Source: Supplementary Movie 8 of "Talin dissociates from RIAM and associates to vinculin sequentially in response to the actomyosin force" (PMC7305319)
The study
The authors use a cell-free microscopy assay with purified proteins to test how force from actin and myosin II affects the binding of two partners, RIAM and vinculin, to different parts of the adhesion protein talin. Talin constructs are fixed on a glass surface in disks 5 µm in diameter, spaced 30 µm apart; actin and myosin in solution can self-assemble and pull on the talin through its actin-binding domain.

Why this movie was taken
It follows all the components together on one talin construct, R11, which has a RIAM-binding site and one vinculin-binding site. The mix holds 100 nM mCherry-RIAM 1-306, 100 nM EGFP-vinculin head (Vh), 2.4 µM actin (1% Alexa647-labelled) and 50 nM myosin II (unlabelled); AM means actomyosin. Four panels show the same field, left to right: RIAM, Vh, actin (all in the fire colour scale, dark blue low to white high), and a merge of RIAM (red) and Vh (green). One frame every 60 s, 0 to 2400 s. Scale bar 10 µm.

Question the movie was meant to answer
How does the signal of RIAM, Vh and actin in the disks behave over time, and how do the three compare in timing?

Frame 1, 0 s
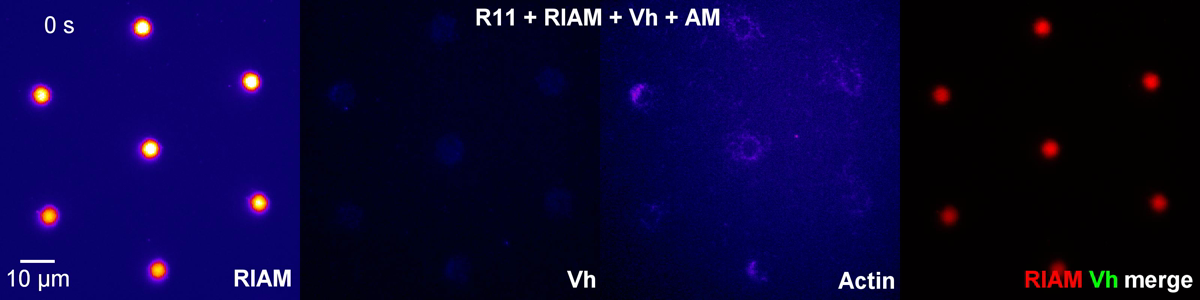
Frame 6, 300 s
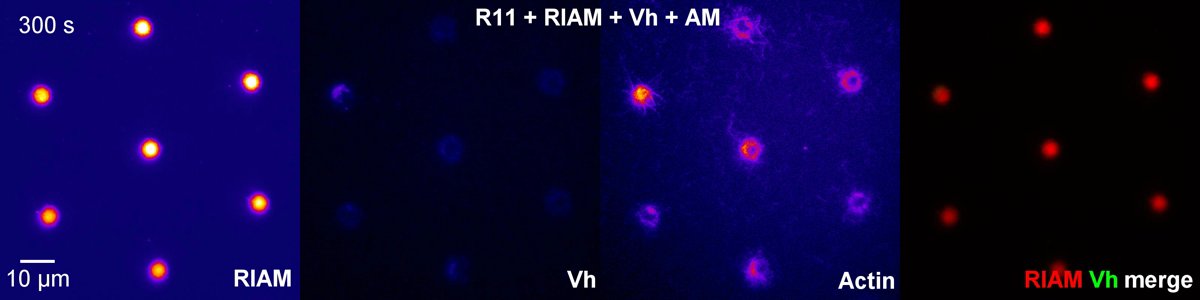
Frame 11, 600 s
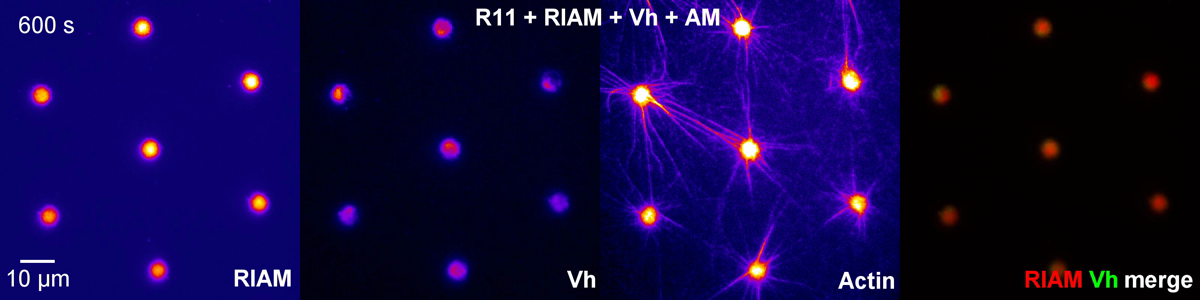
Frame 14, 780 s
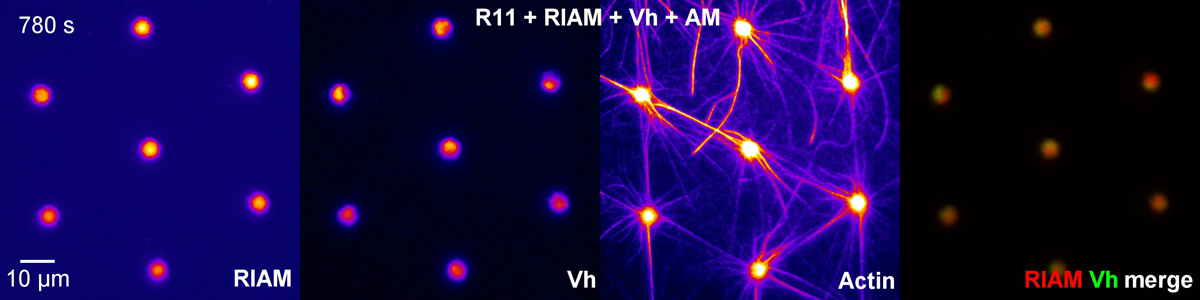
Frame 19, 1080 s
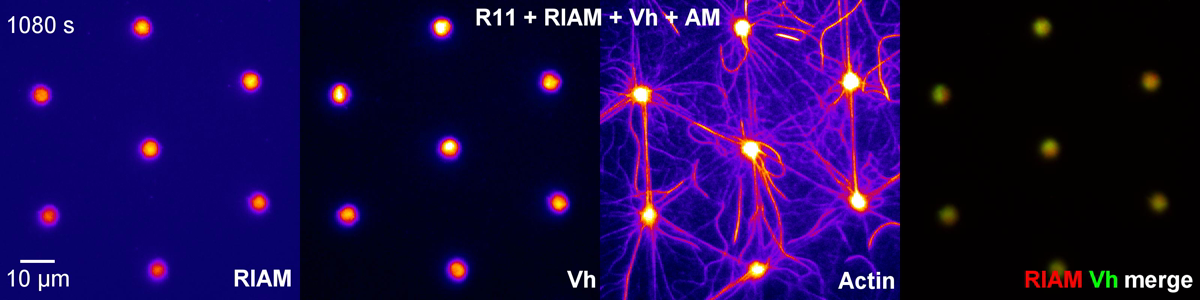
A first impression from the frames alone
RIAM leaves several minutes before Vh arrives, suggesting a talin state that binds neither well. On the left disk RIAM is already dropping at 180 s, when Vh has barely risen. At 600 s the disks have made almost half of their total RIAM loss but only about a quarter of their Vh gain. A one-step swap of folded for open talin with fast binding should give mirrored curves. Possible causes, all inferred: a partly stretched bundle that has lost its RIAM site but still hides the vinculin helix, slow Vh capture, or dense actin excluding RIAM.

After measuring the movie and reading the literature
RIAM leaves talin R11 ahead of vinculin head
In all seven disks of this movie, as actin and myosin build up on the talin R11 piece, its partner RIAM gets halfway through its loss about three to five minutes before vinculin-head binding gets halfway, an order the source paper already reports and plots.

What is untested comes first: nothing here separates slow vinculin-head (Vh) capture from a talin state that binds neither partner. That needs a Vh titration or single-molecule pulling, and no such data are available.

What is seen is clear. RIAM sits on the folded R11 bundle and falls as actomyosin loads the disks; Vh needs a helix exposed. After inverting the colour scale and recovering clipped pixels, RIAM loss is ahead of Vh gain in 7 of 7 disks at 300, 600 and 1080 s. At 600 s RIAM has made 42% of its eventual loss and Vh 23% of its gain. The half-completion lag is 163-318 s, mean 268 s, and 231 s in never-clipped pixels. It survives bleaching, bleed and end-point tests at 149-311 s. The order repeats in Movie 7 on R1-R2-R3, 7 of 7 disks at half completion.

Some measurements limit the reading. Faint Vh already rises on the left disk by 60-120 s, so there is no Vh-free gap. Over half of the RIAM signal stays. Within Movie 8, RIAM loss and Vh gain take similar times from 5% to 50%, 388-564 and 424-640 s.

The controls favour two separate responses. RIAM alone takes 122-172 s from 5% to 50% of its loss (6 disks) and Vh alone 229-563 s (12 disks, two movies), without overlap. But 3 µM RIAM slows Vh filling, 339-552 against 229-317 s (6 disks each), while the final level is unchanged (Fig. 5g), so full independence is not shown. R7-R8 disks under dense actin lose 6-14% of RIAM by 600 s, so actin crowding is unlikely to be the main cause but could add a share. A first-order step of about 272 s reproduces the mean Vh curve, whichever process it stands for.

The source paper reports this. Fig. 4f plots the R11 curves from 59 disks with half-times of 404, 657 and 958 s. The Discussion infers that RIAM release needs less force than exposing the R11 vinculin site and discusses a 3-helix intermediate; Fig. 6b draws R11 with neither partner. The intermediate comes from PMC5940241. What remains is a caveat, that Vh capture may simply be slow, and an early-lag contrast between two constructs that differ in site number and loading speed. Interest is low.

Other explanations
1. R11 that has lost RIAM but hides its vinculin helix (0.35, sub-case of the best explanation). For: 3-helix R11 intermediate in simulation and single-molecule AFM; R1-R2-R3 has a shorter lag at equal Vh (tau 110 s, poor fit rms 0.059, against 240 s); R7-R8 loses some RIAM and the paper finds no Vh binding there (Fig. 2g). Against: bulk curves do not follow one molecule; over half the RIAM stays; Vh occupancy per talin unknown; left-disk Vh rises almost with RIAM loss; PMC5940241 speculates that 3-helix states can bind vinculin, though the source reads the R11 one as cryptic.
2. Slow Vh capture of an exposed site (0.35). For: relaxation fit; would mean about 4e4 per M per s. Against: shorter R1-R2-R3 lag, but that construct has five sites and faster loading. No published R11 on-rate found.
3. Population mixture: weakly loaded talins lose RIAM only, strongly loaded ones gain Vh. Not separable from rivals 1-2 here.
4. Residual RIAM hindering Vh (0.1). For: slower filling with 3 µM RIAM. Against: unchanged final level and earlier start.
5. Actin excluding or dimming RIAM (0.08 as main cause). R7-R8 disks under dense actin lose 6-14% by 600 s and 15-21% by 1200 s in unclipped pixels (6 disks), more than my clipped value of 5-6%, against 44% on R11 at 600 s. Actin display scales may differ between movies, so densities are not strictly comparable, and R7-R8 loss may itself be force-driven. A minor share is possible.
6. Clipping, bleaching, bleed (0.03): lag stays above 145 s.
7. Direct Vh-RIAM competition: RIAM falls without Vh (6 of 6; Fig. 4g).

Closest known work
Nearest: PMC7305319 (the source, opened): same finding, same condition, same two-threshold reading. Left as new: only the untested slow-capture alternative and the contrast in early lag between R11 and R1-R2-R3.
PMC5940241 (opened by passages): R11 unfolds via a stable 3-helix H2-H4 intermediate; partial unfolding proposed to abolish surface partners. No RIAM-vinculin exchange measured.
PMC10354202 (opened by passages): vinculin binding to opened talin R3, on-rate set by the D1 domain. No RIAM, no R11; numerical on-rates are in a figure I did not see.
PMC11333002 (search result only): simulations of vinculin recognising partly unfolded sites.
PMC3605642 (not opened; cited): RIAM and vinculin binding to talin mutually exclusive.

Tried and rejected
Clipping as source of the lag: rejected. Bleaching, bleed, end point: lag stays 149-311 s. Pure fixed delay: worse than relaxation in 7 of 7 disks (rms 0.027 against 0.012 on the mean curve). Vh onset against actin onset between Movies 2 and 8: dropped, actin clipped and labelled differently. First Movie 7 fit (tau 20 s): rejected, Vh clipped. My earlier Movie 2 filling range (129-547 s) was wrong: a check gives 241-547 s with clipped pixels, and unclipped pixels give 299-563 s. My earlier R7-R8 loss (5-6% at 600 s) was understated by clipping: 6-14%. My earlier no-actomyosin range (0.98-1.00) was likewise clipped: 0.91-0.97 at 1200 s.

